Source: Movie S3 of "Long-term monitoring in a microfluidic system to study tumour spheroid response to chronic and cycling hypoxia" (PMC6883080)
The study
The authors grow MCF-7 human breast tumour cells into spheroids inside alginate core-shell hydrogel beads (core with collagen I and Matrigel), trap them in a microfluidic chip that sets the oxygen level, and film them for days.

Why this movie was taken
It shows one spheroid during about 72 h of perfusion with 10 µM doxorubicin while the gas is cycled (4 h at 0% O2, then 4 h at 20% O2, always with 5% CO2). Red is the intrinsic fluorescence of doxorubicin, an anticancer drug that binds DNA; its fluorescence is quenched when it intercalates DNA. No other stain is described. Each frame is a single two-photon slice about 50 µm deep in the spheroid. Top right: oxygen level (%). Bottom right: clock (h:min:s), 00:21:16 to 72:11:17. Frames average about 40 min apart; stage problems reduced time resolution in the first ~24 h. No scale bar is seen in the first and last frames. Identification rests on the caption and file order; the 0 label in both those frames would also fit the constant-0% movie.

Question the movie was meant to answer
How are doxorubicin signal and cells distributed in the spheroid over time under this oxygen profile?

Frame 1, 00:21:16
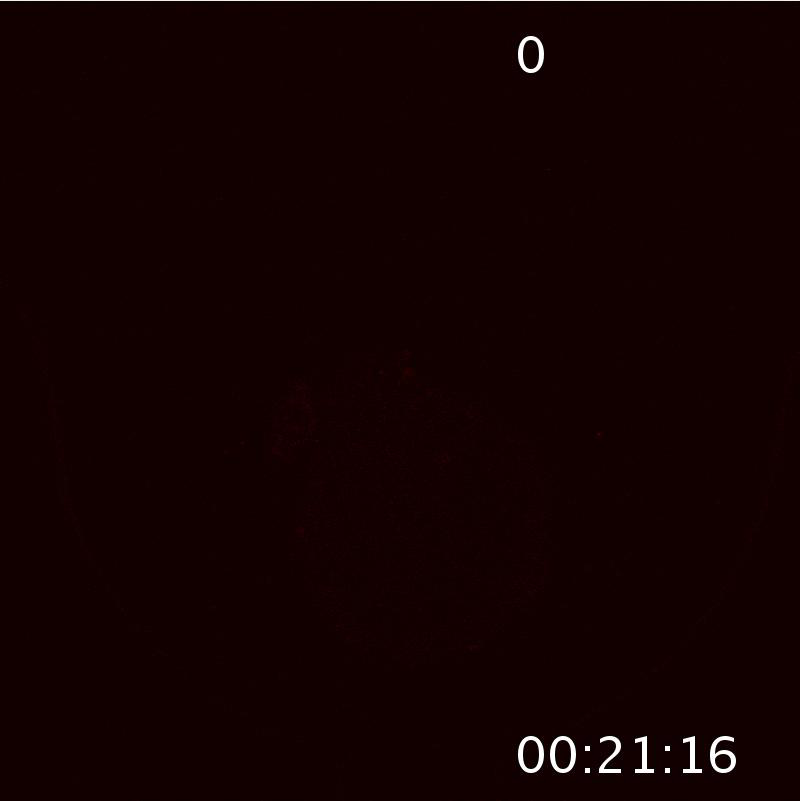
MCF-7 breast tumour cells have packed themselves into a compact, rounded spheroid, grown in the collagen and Matrigel core of an alginate bead. The faint curved line around it is the wall of the chip's trap. With no vessels, every cell depends on diffusion: oxygen and doxorubicin enter from the perfused medium through the hydrogel, then pass from cell layer to cell layer. In tumour cells generally, doxorubicin crosses membranes, intercalates DNA and poisons topoisomerase II, so that dividing cells accumulate double-strand breaks. Hypoxia can blunt this by slowing proliferation and limiting oxygen-dependent radical formation. The experiment asks where drug and cells end up as oxygen cycles over three days.

At 21 minutes the spheroid has accumulated little detectable drug; it is almost dark as recorded. Brightening reveals a weak, fairly even signal across the slice, with no clear rim-to-core gradient. This may be early doxorubicin, cell autofluorescence or both, and quenching on DNA could hide some bound drug. A small cell cluster beside the spheroid is slightly brighter, perhaps because its cells are more exposed or have damaged membranes. The spheroid's outline is still coherent, with no obvious break-up. The gas is set to 0% oxygen, but the frame cannot show how hypoxic the cells already are.

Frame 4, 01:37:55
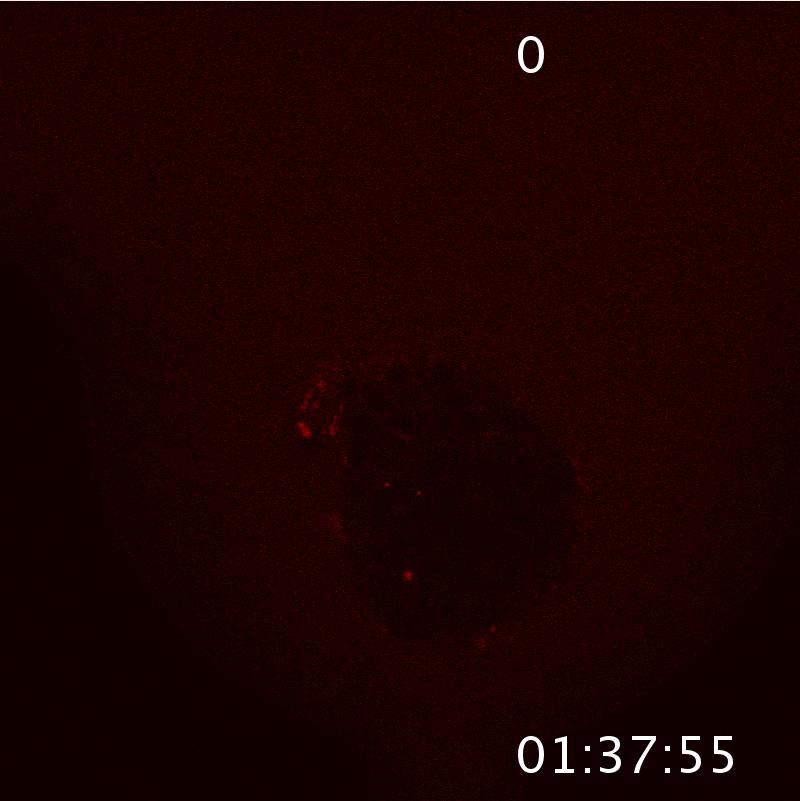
Doxorubicin has reached the spheroid's surroundings but has barely become visible inside it. The medium and gel stayed dark until about 47 min, then filled weakly by 1:12 and strongly by 1:38, so the earlier weak spheroid signal was probably mostly autofluorescence. Most tumour cells now form a dark mass against the drug-filled gel. Near the surface, cell-sized dark areas are separated by faint signal, suggesting that some drug moves between cells. Darkness inside the mass does not prove drug exclusion: uptake may lag, DNA may quench bound drug, and tissue scatters light.

The adjacent cluster and patches along the spheroid's edge had already brightened at 1:12, consistent with early uptake by exposed cells. Together with a few bright spots inside, they may include damaged cells or drug trapped in acidic vesicles. Oxygen has stayed at 0%, so this change cannot be credited to cycling. Drug signal fills the trap up to its wall and stops there.

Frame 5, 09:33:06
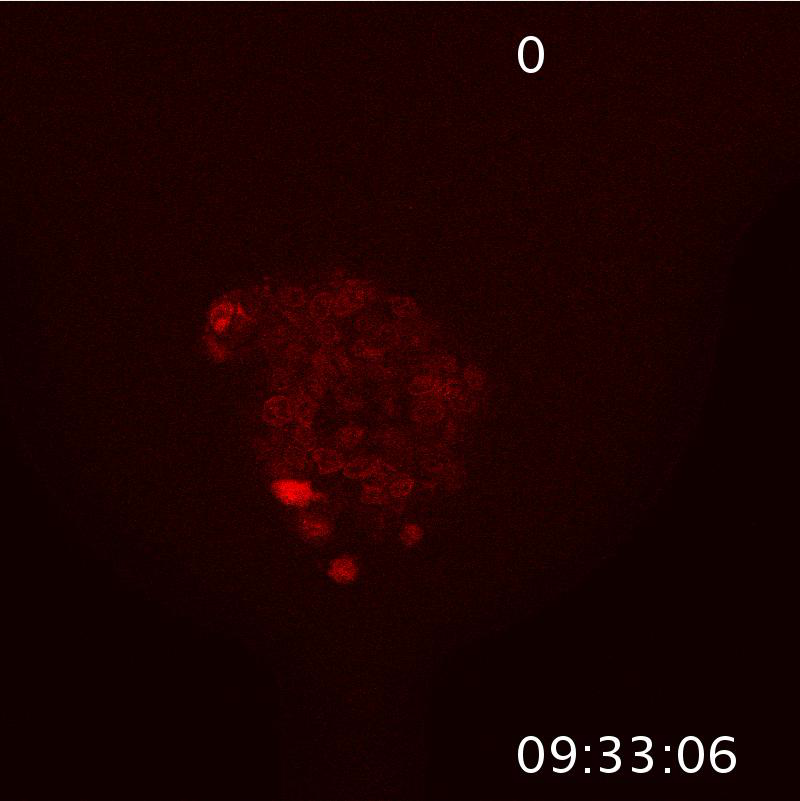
The tumour cells have now taken up doxorubicin through much of the spheroid, reversing the earlier contrast: they outshine the surrounding gel. That supports uptake lag as a main reason for the dark mass at 1:38. Many cells show a ring of signal around a dimmer interior, probably drug in cytoplasm and membranes around nuclei where DNA-bound drug is quenched, although a ring cannot exclude low nuclear uptake. The centre remains somewhat dimmer, consistent with slower delivery there.

A few rounded cells at the spheroid's lower end, and parts of the side cluster, are much brighter and more evenly filled. They are probably damaged or dying cells with leaky membranes; the brightest lies near an earlier bright spot. Dark gaps separate these cells, so the lower edge may be loosening, or dim neighbours may fill the gaps.

The schedule implies an intervening 20% phase, but both frames read 0%, so they cannot separate reoxygenation effects from eight more hours of exposure.

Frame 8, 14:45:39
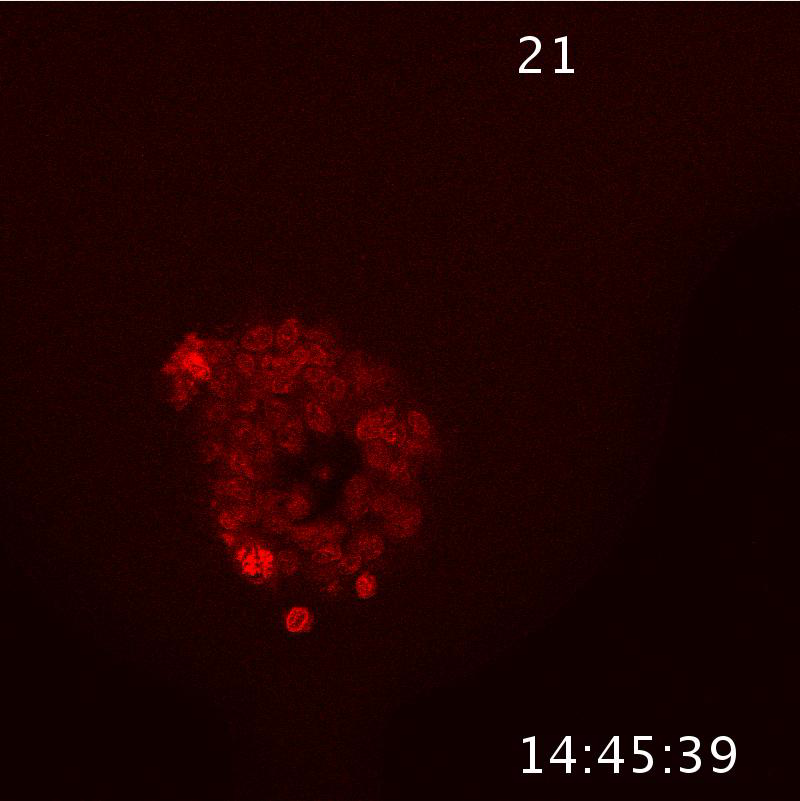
The tumour cells have loaded considerably more doxorubicin while the gel has hardly brightened, so the drug is accumulating in cells rather than just equilibrating with the medium. Little changed up to 10:43, still at 0% oxygen; the rise came in the unrecorded four hours that followed. Many cell interiors are now filled or mottled rather than mere rings, perhaps because drug exceeds what DNA can bind and quench, though a shift in focal depth could contribute.

A dark, sharply bounded region now stands out at the centre, where signal was already low. It could be a lumen, a necrotic space or cells the drug has not reached; darkness alone cannot distinguish these. In the side cluster, a thin shell around a dark interior is replaced by an irregular bright clump. This is more likely a different level through the cluster than a collapse, because the spheroid's own section is also a fifth larger after the gap.

The 21% label rules out the constant-0% movie, but the sampling gap prevents crediting reoxygenation. The spheroid and trap moved together, so this is not migration.

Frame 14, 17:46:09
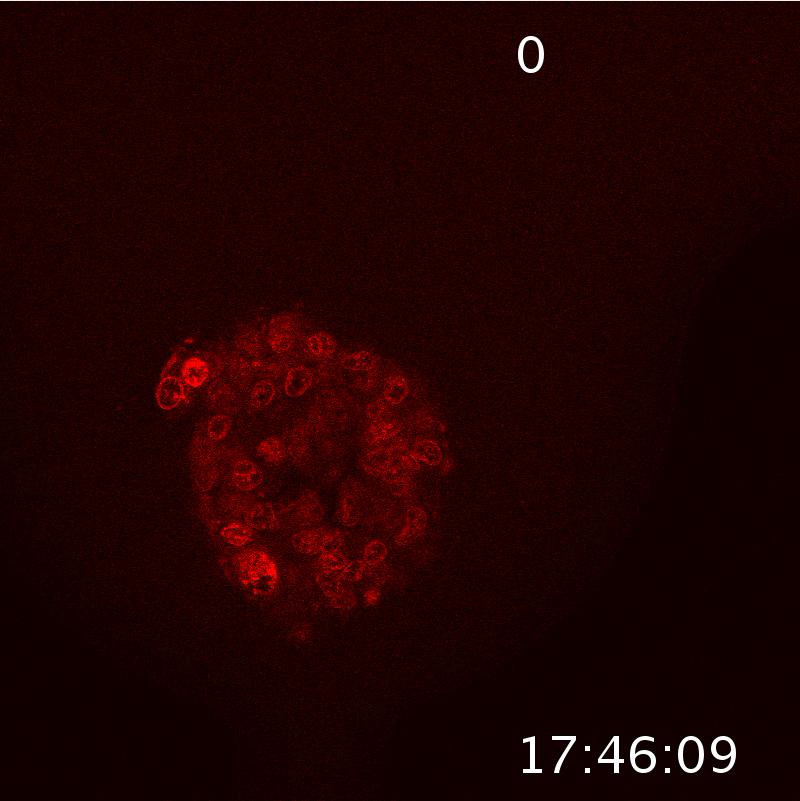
The spheroid begins to swell when its oxygen is removed, while its cells keep their doxorubicin. The label goes from 21% at 15:46 to 0% at 16:16; by 17:46 the section is about 16% larger in area, growing at every frame, and recognisable cells have moved a few per cent farther apart. Cells short of oxygen probably run low on ATP for ion pumping and take up salt and water; ATP depletion makes other cells swell this way (PMC3513597). Overall signal does not drop abruptly, and the spheroid does not break up.

The slice probably also changes level, since swelling carries cells through a fixed optical plane: the side cluster, already resolving before the switch, separates into individual cells, and the detached lower cell blurs away. The central dark region narrows and partly fills with faint signal, so it may be a space that swelling cells can close, although slow drug arrival remains possible.

Many cells now show thin oval rings with spotted interiors, separated by dimmer space. These rings may be nuclear rims, with DNA-bound drug quenched inside, rather than the cytoplasm suggested earlier. The brightest lower cell remains riddled with dark holes, perhaps vacuoles in a damaged cell.

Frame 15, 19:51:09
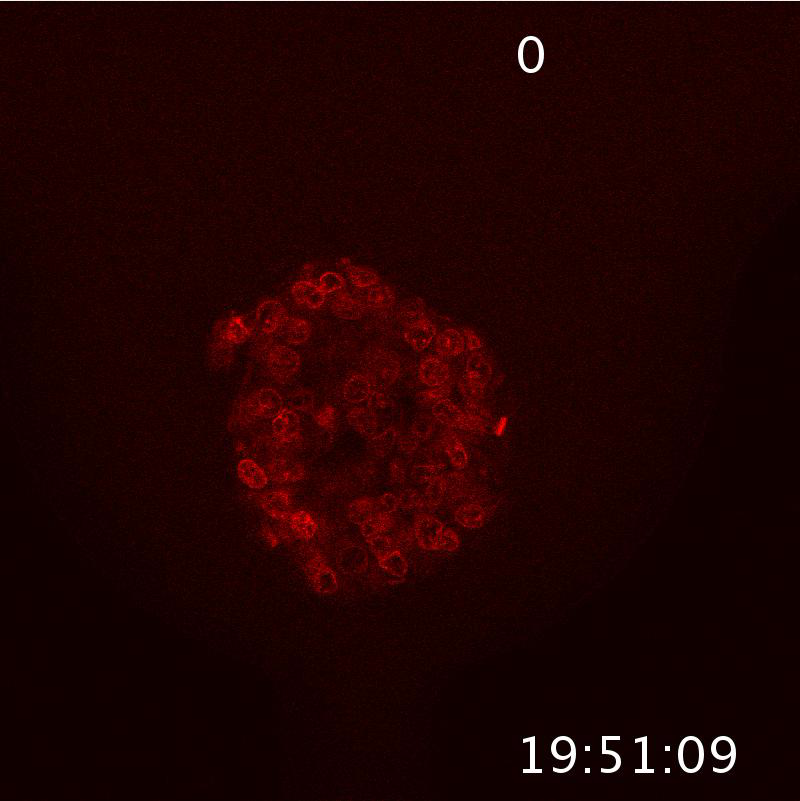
The spheroid is still swelling after nearly four hours at 0% oxygen, and its cells still hold doxorubicin. Its section is about 11% larger than at 17:46 and nearly 30% larger than before the switch; some of that may be a new level, because the field was repositioned in between. The mass remains coherent, so hypoxia of this length has produced neither obvious drug loss nor break-up.

Faint rings now mark individual cells well inside the spheroid, including beside the remaining dark gap. Drug has therefore reached at least some interior cells, which argues against the whole dim centre being an empty or necrotic space. These cells are weaker than many near the surface, consistent with slower delivery, lower uptake or greater light loss.

The side cluster is blurred and the very bright, hole-riddled lower cell is no longer recognisable. Their disappearance, and the slightly dimmer look overall, are not evidence of death or efflux; the level has changed, and swelling also spreads the same drug over a larger section. Many rings enclose spots, still compatible with nuclear rims, but some touch their neighbours directly, so whole-cell outlines remain possible.

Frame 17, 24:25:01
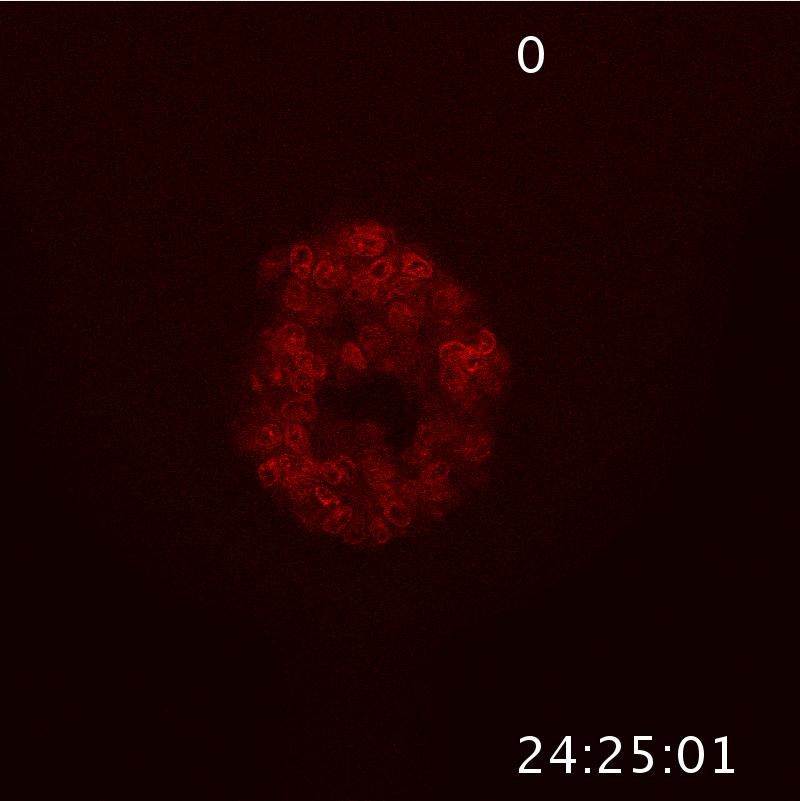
The spheroid has shrunk in a 21% oxygen phase and is only starting to enlarge again as oxygen is withdrawn. Its section is about 16% smaller at 22:17 than at 19:51, then 4% larger at 24:25, where the label reads 0%, probably soon after the switch. The wide sampling and repositioned field limit how much of this is volume, but the direction fits cells shedding water once oxygen, and probably ATP, is restored. Drug stays in the cells, with no obvious loss of cells. Signal was weaker at 22:17 and partly recovered, but the changed slice prevents crediting either step to oxygen.

The central dark region is wide and sharply bounded at both 22:17 and 24:25, with the same tongue of dim cells bulging in from below and recognisable neighbours around it. Its partial closure at 17:46 and 19:51, when the spheroid was swollen, suggests a real space whose size changes as the cells around it swell, though those slices also differed. Drug-bearing cells lie close to much of its edge, which weakens slow drug penetration as the explanation. A lumen, or a space left by dead cells, now seems more likely, although unlabelled cells or debris could still fill it.

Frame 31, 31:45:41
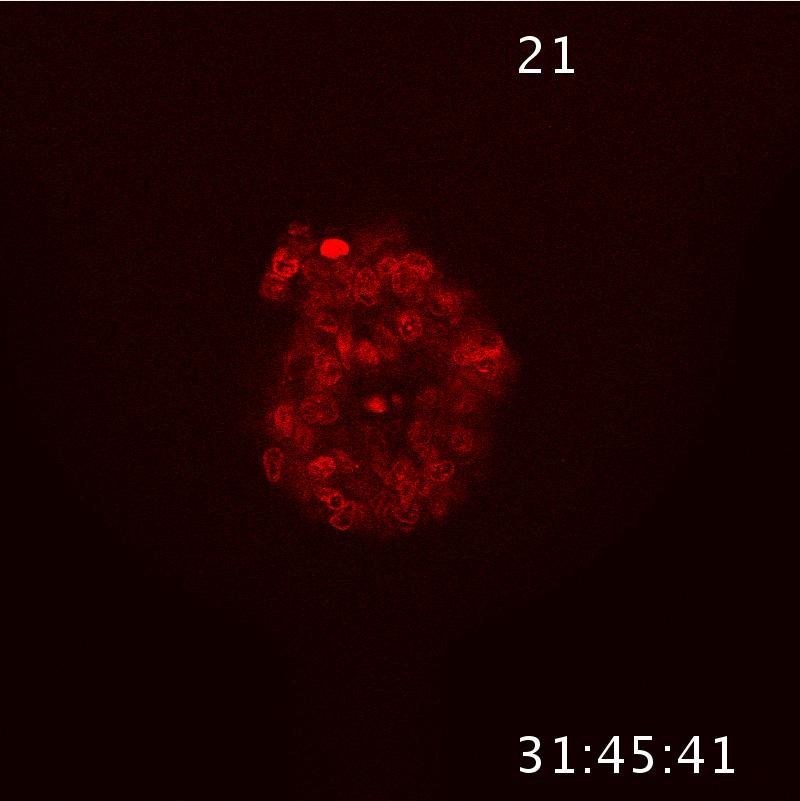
The spheroid swells and shrinks in step with oxygen. At 0% its section grows about 8% from 24:25 to 27:36, then loses about 12% by 31:45 at 21%, while cells draw apart and together accordingly. Such reversible change fits salt and water entering cells when ATP for ion pumping runs low, then leaving. The central gap fits too: faint signal fills it by 27:05 and it reopens in the first hour at 21%.

Individual cells are now probably dying while most of the spheroid holds its doxorubicin. A cell at the upper edge brightens at 28:08, the first frame after reoxygenation, is evenly filled by 29:12 and stays so. Most neighbours still show rings, so this looks like membrane failure or nuclear condensation in one cell, with drug exceeding what DNA can quench. Reoxygenation could have tipped it, or the shrinking tissue carried it into the slice.

A compact body appeared in the dim centre at 27:36, before the switch. It drifts sideways by more than a nuclear width, fades at 30:13 and brightens again, with a smaller fragment nearby, perhaps apoptotic debris loose in the gap. A lobed bright body near the right margin shows from 29:12 to 30:44, then leaves the slice. A notch deepens beside the upper cells as the spheroid contracts.

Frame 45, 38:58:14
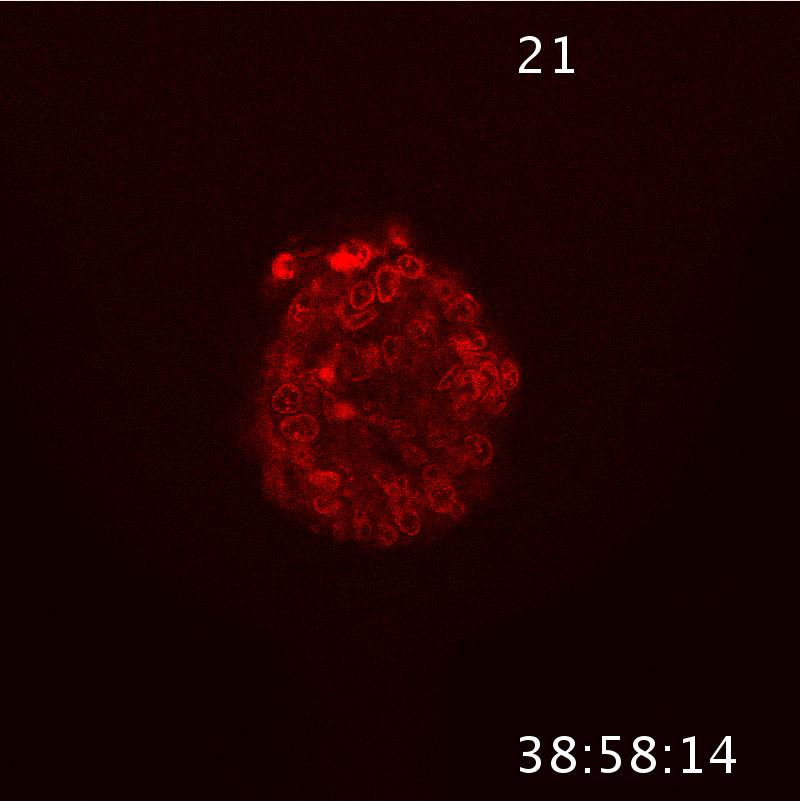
The spheroid goes through another full volume cycle: its section swells about 17% by 35:52 at 0% oxygen, then loses about 5% by 38:58 at 21%. The return is incomplete, so the tissue ends larger than at 31:45, perhaps because its cells no longer recover volume fully, or because the slice has moved.

More cells are showing the drug-filled, condensed look of probable death, while most keep their doxorubicin. A cell beside the upper notch changes from a ring with a mottled interior at 31:45 to an evenly bright body by 34:20, and stays that way. It filled at 0% oxygen, which weakens any simple link between return to 21% and death; cumulative drug damage fits better, though delayed reoxygenation injury remains possible. Left of the centre, a wedge-shaped cell is filled by 32:47, almost vanishes at peak swelling, returns from 36:23 and is a smaller body by 37:56. Passage through the slice can explain the disappearance; shrinkage and chromatin condensation may explain the smaller body.

The compact central body stays bright to 37:25, then slides about a nuclear width or more sideways past stationary neighbours and dims, with a body of that kind still there at 38:58. That movement suggests debris or a dead cell loosely held in the central space. The lobed body at the right margin reappears at 32:17, so it had only left the slice. Crisp oval rings enclosing spots persist near the surface.

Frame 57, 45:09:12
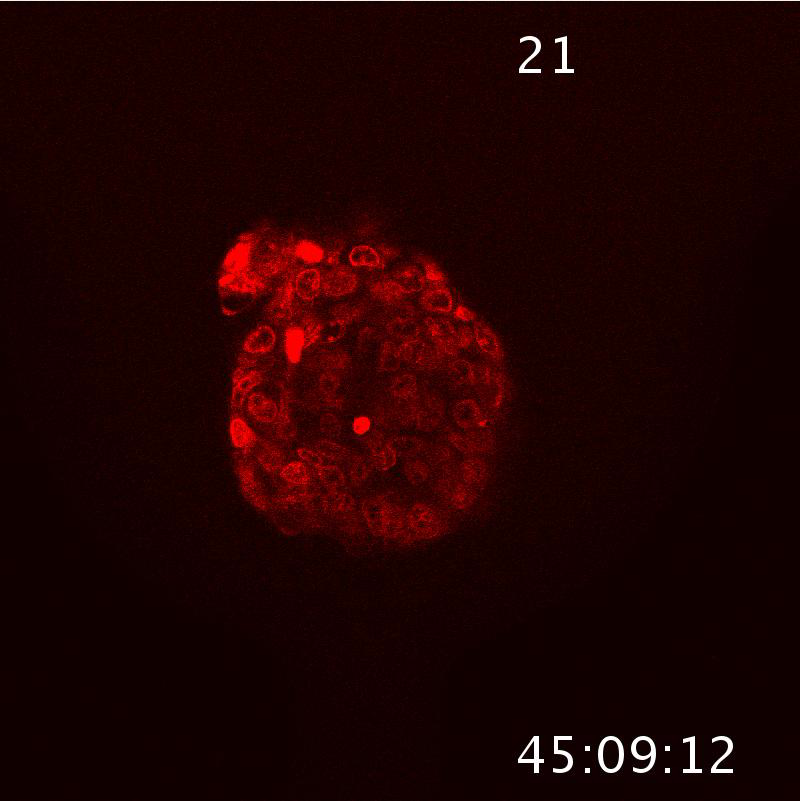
The spheroid swells steadily through a whole 0% phase, its section growing about 16% from 38:58 to 43:36, and begins to contract, by about 2.5%, in the first frame labelled 21%, at 44:07. Ring-bearing cells keep their doxorubicin from 40:00 to 43:05; the slight dimming as they swell is what spreading the same drug over a larger volume would give. Faint rings now show drug-bearing cells across much of the centre, so the earlier central space is probably not a large lumen at this level, though small gaps may exist.

A few cells probably continue to die. One below the upper edge brightened by 42:04, still at 0%, and was narrower by 43:36, perhaps shrinking; a change of optical section could also do this. A body on the upper edge is saturated from 40:30 to 44:38. The compact central body drifts back toward its earlier place by 40:30, nearly vanishes from 41:32 and is bright again by 43:36. Swelling tissue carrying debris or a condensed nucleus through the focal plane would explain this.

From 44:07 the spheroid starts to move sideways within its fixed trap. By 45:09 several intensely filled bodies and the bright side cluster appear together, while familiar cells vanish. A depth shift or rotation is likelier than a burst of reoxygenation-induced death, although these drug-filled cells are probably damaged.

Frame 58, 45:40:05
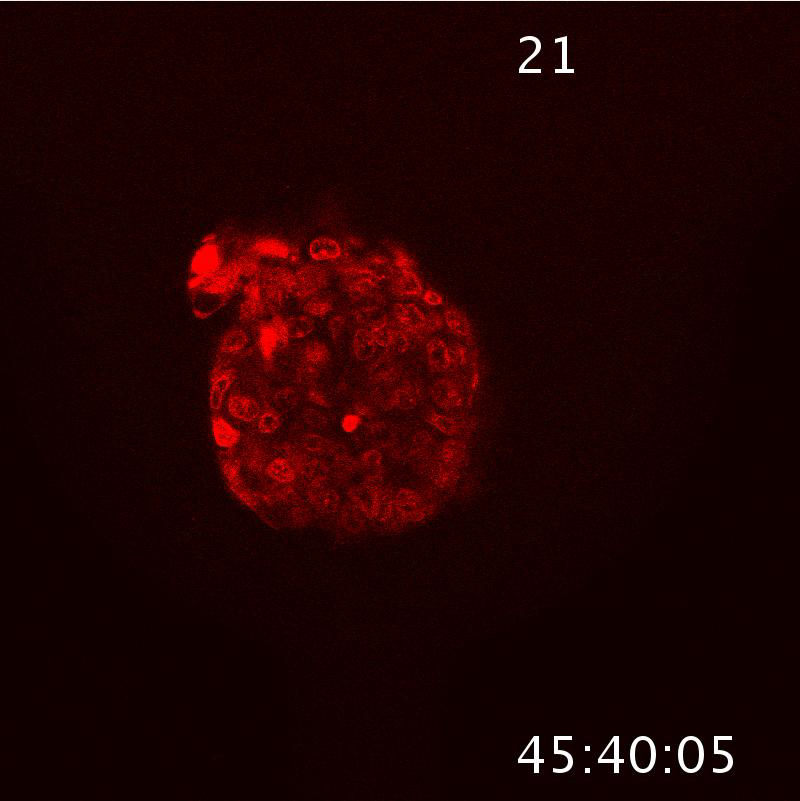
The spheroid keeps its cells and their doxorubicin through another half hour at 21% oxygen, with no new burst of filled, dying-looking cells. It has turned slightly in its trap as one body: the upper cells and side cluster shift sideways more than the lower cells, and the right flank rises relative to the left. This favours the rotation I suggested at 45:09 over active migration, and a rolling spheroid would also carry different cells into the slice, as seen in the upper right interior.

The intensely filled bodies in the side cluster, left flank and centre persist, so they are stable, probably dead or dying cells rather than transient flashes. The elongated body and its upper neighbour have softened and dimmed. Drug leaking from broken cells could do this, but their both fading as the slice changes makes loss of focus likelier. The compact central body shifts less than most neighbours, a weak hint of loosely held debris.

